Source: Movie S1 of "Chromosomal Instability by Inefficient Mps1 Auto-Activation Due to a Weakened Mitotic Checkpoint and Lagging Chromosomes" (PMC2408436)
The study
The authors map phosphorylation sites on the human mitotic kinase Mps1, which is needed for the mitotic checkpoint and for correcting faulty chromosome attachments. They replace the cell's own Mps1 with mutant versions and test what individual sites do in mitosis.

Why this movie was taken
It follows mitosis without spindle drugs in a cultured human U2OS cell. Endogenous Mps1 was depleted with shRNA and replaced with an RNAi-resistant, LAP-tagged Mps1-T676A, in which threonine 676, in the activation loop of the kinase domain, is changed to alanine so that it cannot be phosphorylated. The grey signal is co-transfected H2B-EYFP, which marks DNA; spindle, kinetochores and cell outline are not labelled. Single panel, fluorescence time-lapse. The printed clock runs from 0 to 30 min over 11 frames, so about 3 min per frame. No scale bar is seen in the frames supplied. No control cell is shown in this file.

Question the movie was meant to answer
How do the chromosomes behave during mitosis in a cell whose Mps1 cannot be phosphorylated on T676?

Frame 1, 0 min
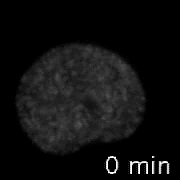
The cell is still before nuclear envelope breakdown, in late G2 or the first part of prophase. Its H2B-EYFP-marked chromatin fills a broad, smooth-edged nucleus with one indentation, so the envelope, though unlabelled, is probably intact. The chromatin is finely mottled with small denser patches but no separate threads, meaning condensation has barely begun, if at all; a darker pocket near the centre is probably a nucleolus that has not yet dispersed. The faint signal fits histone spread through a large volume.

In a normal division, condensins and mitotic kinases compact the chromosomes, the envelope breaks down, and spindle microtubules capture kinetochores. Mps1 at unattached kinetochores helps recruit Mad and Bub proteins, which keep APC/C-Cdc20 inhibited so that securin and cyclin B persist. Mps1 also helps release faulty attachments so that sister chromatids can biorient. As a yardstick, half of U2OS-derived cells with an inhibitable but active Mps1 began to furrow 18 min after envelope breakdown, and 12 min once it was inhibited (PMC2858645); anaphase comes shortly before furrowing.

Here the only substantial Mps1 should be T676A, whose activation loop cannot be phosphorylated at that site; in other work this lowers kinase activity without abolishing it (PMC4179234). The movie therefore tests whether chromosomes still align, and whether anaphase waits for them. Kinetochores and spindle must be inferred from DNA alone.

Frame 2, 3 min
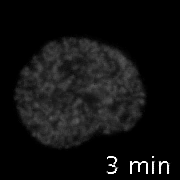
The cell is now condensing its chromosomes, which places it in prophase. In three minutes the fine H2B-EYFP mottling has coarsened into thicker clumps and short strands separated by darker, DNA-poor channels, most clearly at the nuclear periphery, where the smooth edge has become slightly scalloped. Condensin II, acting with cyclin-dependent kinase, probably drives this by looping and compacting each chromosome in place; from other work, it is the condensin with access to chromatin before the envelope opens. A small focus shift could sharpen the texture, but later frames should show whether the coarsening continues.

The chromatin still fills nearly the same broad outline, with its indentation, so the envelope has probably not yet broken down and spindle microtubules probably cannot yet reach the kinetochores. Entry into mitosis is therefore under way with Mps1-T676A, but attachment and checkpoint timing are still untested. The central dark pocket persists, consistent with a nucleolar remnant.

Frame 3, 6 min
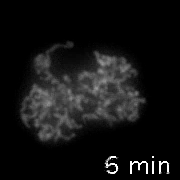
The nuclear envelope has probably broken down during these three minutes, putting the cell in early prometaphase. The smooth nuclear boundary is gone: the H2B-EYFP-marked chromosomes now form a ragged, smaller mass of distinct, brighter threads and loops, with arms projecting from its edge. This continuing condensation supports the prophase reading at 3 min, since a focus shift alone would not redraw the whole outline.

Chromosomes have also cleared a deep bay on one side, where chromatin lay before. A centrosomal aster may be pushing in there, with dynein pulling on envelope remnants and microtubules moving chromosomes inward; without a spindle label this is a guess. Along the bay's outer rim, one thin strand ends in a small knob, probably a chromosome arm left behind, held by a membrane remnant or stretched.

Kinetochores should now be open to microtubules, so the test of Mps1-T676A begins about here. Scattered, unaligned chromosomes are normal this early and do not yet show a defect.

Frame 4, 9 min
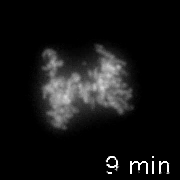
The cell is now in prometaphase, and its chromosomes are probably being drawn in around a forming bipolar spindle. The H2B-EYFP-marked mass has narrowed by about a quarter and its threads have become thicker, brighter bodies. Condensin I, which mostly gains access once the envelope opens and in other human cells compacts chromosomes mainly across their width at this stage (PMC6028534), is probably at work. This supports envelope breakdown by 6 min.

A second DNA-free bay has deepened opposite the first, leaving two lobes joined by a bridge of chromosomes. The simplest reading is a spindle pole in each bay, with dynein, kinetochore motors and microtubules pushing on arms gathering chromosomes between them. The lobes are not early anaphase sets, since they have moved closer together, not apart.

The thin knobbed strand is gone, leaving a short hook, so that arm probably recoiled or left focus. Some chromosomes still reach poleward beside the bays, and one faint speck lies within one. Such misalignment is normal at this stage, so T676A shows no clear defect yet.

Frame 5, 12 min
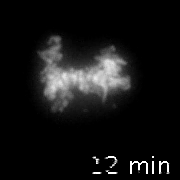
The chromosomes are congressing, and a rough metaphase plate is forming. The thin bridge between the two lobes has filled into a dense, nearly continuous bar of H2B-EYFP-marked chromosomes. The bays on either side have widened, which strengthens the case for a bipolar spindle with a pole in each. Kinetochore microtubules, CENP-E and chromokinesins pushing on arms probably drive this, so T676A has not blocked bulk congression.

Alignment is uneven. One lobe has drawn in strongly toward the bar, while at the other end a looped cluster still stands well off it toward one pole, and a smaller group trails toward the other pole. These chromosomes may be poorly attached or attached to one pole only, errors that Mps1 normally helps correct. A tapered spike from the bar is probably an arm or a chromosome pulled poleward; the faint specks beyond it are unidentified.

This is probably only 6–9 min after envelope breakdown, when laggards are still normal. The test is whether anaphase waits for them.

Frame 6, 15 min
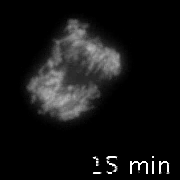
The cell has probably entered anaphase without waiting for its chromosomes to align. The rough plate has split into two broad H2B-EYFP-marked masses moving apart, though on an axis about 35 degrees from the line through the inferred poles. Chromatin strands trail from both masses into the gap, as expected when kinetochores lead and arms lag. A prometaphase ring seen end-on could also look hollow, but its arms would usually point outward; continued separation would settle this.

If so, APC/C-Cdc20 has triggered securin and cyclin B destruction, and separase has cut cohesin, only about 6–12 min after probable envelope breakdown. That looks early, since U2OS-derived cells with active Mps1 took a median of 18 min to furrow and inhibited ones 12 min (PMC2858645), though furrowing follows anaphase and the ranges may overlap. The off-plate clusters had not visibly joined the plate at 12 min, and alignment within the last three minutes would have been missed. A weak checkpoint with T676A would explain it, though no control is shown.

Along one side, a chain of chromatin still links the masses, probably laggards, merotelic attachments or incompletely separated sisters. T676A may thus impair both error correction and the delay that allows it.

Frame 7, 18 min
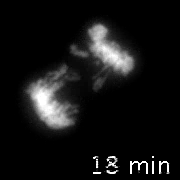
The cell is in anaphase, so this interval settles the ambiguity at 15 min: a prometaphase ring would not have split into two sets. The sets are now about one and a half times as far apart. Each has drawn into a tighter, brighter band, probably as kinetochore fibres shorten, the spindle elongates and the chromosomes compact, though focus may add to the brightness. Cohesin has therefore been cut on most chromosomes, and the spindle can still pull them apart with Mps1-T676A.

Segregation is not clean. The chain that linked the sets has parted, leaving a short chromatin rod in the gap, set off from the main masses but with one end almost touching one set; it is probably a merotelic laggard. Thin strands also trail from both sets, a pair with thicker ends from the set near the rod and fainter ones facing them from the other; these could be long arms or stretched laggards. The rounded knob at the end of the set near the rod is probably the formerly off-plate cluster, and some of its sisters may have gone to the same pole. These errors fit poor correction plus early anaphase, but their cause is not shown here, and some lagging is also reported in nearly a fifth of dividing human cells (PMC8668953).

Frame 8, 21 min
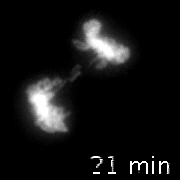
The cell is in late anaphase, and separation of the main chromosome sets has slowed sharply. The distance between their centres grew by only about a tenth, against more than half in the previous interval, while each H2B-EYFP-marked band became a little denser. This probably reflects kinetochore fibres near their shortest length and continued anaphase compaction, although overlap and focus may add brightness.

The spindle is still collecting stragglers. The rod that lay just off one set at 18 min now joins it, and that set's trailing strands have shortened. These chromosomes were therefore late rather than permanently stuck; a merotelic kinetochore can still move this way if one pole's microtubules win.

A faint pair of short strands remains in the gap, tethered to the other set by a thin thread. It is probably a lagging chromatid or stretched arms, now exposed as the rest of that set draws in. The off-axis knob also persists, so segregation under Mps1-T676A remains uneven; DNA alone cannot show whether chromosome numbers are equal.

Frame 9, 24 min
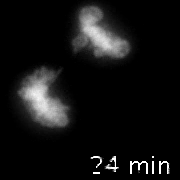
The cell is probably passing from late anaphase into telophase. The sets have hardly moved farther apart, which supports the reading that poleward movement is ending. Each H2B-EYFP-marked mass has become dimmer, smoother and blunter-edged, as expected when falling Cdk1 activity and phosphatases let chromosomes begin to decondense and envelope membrane gather on them. Both are unlabelled here, and a focus change or bleaching could also lower the signal.

The gap is now clear of visible chromatin. The paired strands are gone and their set keeps only a short spike, so they were probably reeled in, although they could have left focus. No persistent bridge is seen.

The other set is still lobed. The late rod at its side now forms a rounded, fainter lobe with a tail, partly set off by a dark cleft. With the enlarged knob, it may produce a misshapen nucleus or micronucleus under Mps1-T676A.

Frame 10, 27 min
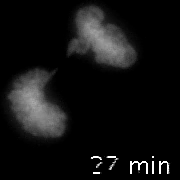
The cell is in telophase, and its two daughter chromosome sets are becoming nuclei. Each H2B-EYFP-marked mass has swollen by roughly a quarter or more in area while growing dimmer and more even, and individual chromosomes no longer stand out. Bleaching alone would not enlarge them, so this strengthens the decondensation reading. Underneath, condensin is probably losing its hold as Cdk1 phosphorylation is reversed, and new envelopes with working pores may be importing protein and swelling the nuclei. The sets have moved slightly farther apart, perhaps through late spindle elongation or reshaping of the daughter cells.

The earlier segregation errors are being carried into nuclear shape. The late rod's lobe remains beside its set, now a two-part bud with a tail and apparently joined by a narrow neck, and the knob persists as a broad lobe. The other nucleus is smoother but keeps its spike. Lobed nuclei now look likely under Mps1-T676A; a separate micronucleus is not established.

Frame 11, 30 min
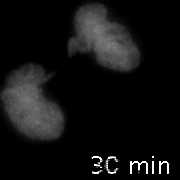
The daughter nuclei are still expanding in late telophase, as chromatin decondenses and, probably, new envelopes import protein. Both H2B-EYFP-marked nuclei have grown again, by roughly 15–25%, while dimming and becoming more even; most of the dimming is spreading, since the summed signal fell only about 5%. Small darker patches within them may be early nucleolar sites or simply gaps between chromosomes.

Expansion has not rounded out the earlier errors. One nucleus is pinched into two broad lobes, one derived from the knob, and the late rod's bud remains at its side on a faint neck. The other nucleus has swollen away from the gap, yet its spike's tip has hardly moved, so that chromatin may be tethered in the midzone; this is a guess.

Overall, the cell reached anaphase 6-12 min after probable envelope breakdown, with chromosomes off the plate when last seen before it, and left misshapen nuclei. The two nuclei hold roughly equal H2B signal, so any gain or loss is too small to show this way. This fits T676 phosphorylation supporting Mps1's checkpoint and error-correction roles, but one cell without a control cannot prove it. Cytokinesis and chromosome counts remain unseen.

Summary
Mitosis compacts chromosomes, attaches sister kinetochores to opposite spindle poles, and normally delays cohesin cleavage until attachment is complete. Mps1 supports that delay and the correction of faulty attachments.

In this cell, H2B-EYFP-marked chromatin was nearly uncondensed at 0 min and condensing at 3 min. The envelope probably broke down between 3 and 6 min. By 9 min chromosomes were gathering between two DNA-free bays, probably around a bipolar spindle, and at 12 min they formed a rough plate with clusters still off it. Two sets were separating by 15 min, and 18 min confirmed anaphase. Laggards trailed between them; a rod lying just off one set joined it by 21 min, and the gap was clear of visible chromatin by 24 min. From 24 to 30 min the sets swelled and dimmed as chromatin decondensed and, probably, envelopes reformed. The resulting nuclei were lobed, one with a side bud and the other with a spike.

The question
With Mps1-T676A, chromosomes condensed, partly congressed and separated into two main sets, but no fully aligned plate was seen before anaphase and segregation was uneven. The 12 and 15 min frames show this best: off-plate clusters, then separation about 6–12 min after probable envelope breakdown. The 18 and 21 min frames show laggards, and 24–30 min misshapen nuclei. A second T676A cell, in Movie S2, is similar: a chromosome cluster off the plate, anaphase roughly 9–15 min after probable breakdown, laggards and budded chromatin.

The movie answers partly. It describes this cell's chromosome behaviour clearly, but assigning it to lost T676 phosphorylation needs controls, and neither movie has one. U2OS-derived cells with active Mps1 furrowed at a median of 18 min after breakdown, and inhibited ones at 12 min (PMC2858645), so the timing is suggestive rather than decisive. A weakened checkpoint and poor error correction fit; attachments, checkpoint proteins, residual endogenous Mps1 and chromosome counts are not visible.

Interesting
1. The rod beside one set at 18 min joined it by 21 min and became a budded lobe, still apparently joined by a neck at 30 min. Late chromatin may be enclosed with the main nucleus yet remain distorted. The lineage is fairly certain, the continuity less so. Lamin B and kinetochore labels, imaged in 3D, would test it.

2. The other nucleus swelled away from the gap between 24 and 30 min, while its spike's tip hardly moved. A fine DNA bridge or midzone microtubules may hold it; confidence is low. PICH or BAF staining and a tubulin label would help, as would cutting the spike's tip with a laser to look for recoil.

3. The sets separated along an axis tilted about 35–50 degrees from that suggested by the bays at 9 min, with most of the turn already present at 15 min. The spindle may have rotated or been poorly anchored, or the bays may mark its poles imprecisely. The tilt is clear, its cause uncertain. Tracking centrosomes and cortex in T676A and wild-type rescue cells would distinguish these.

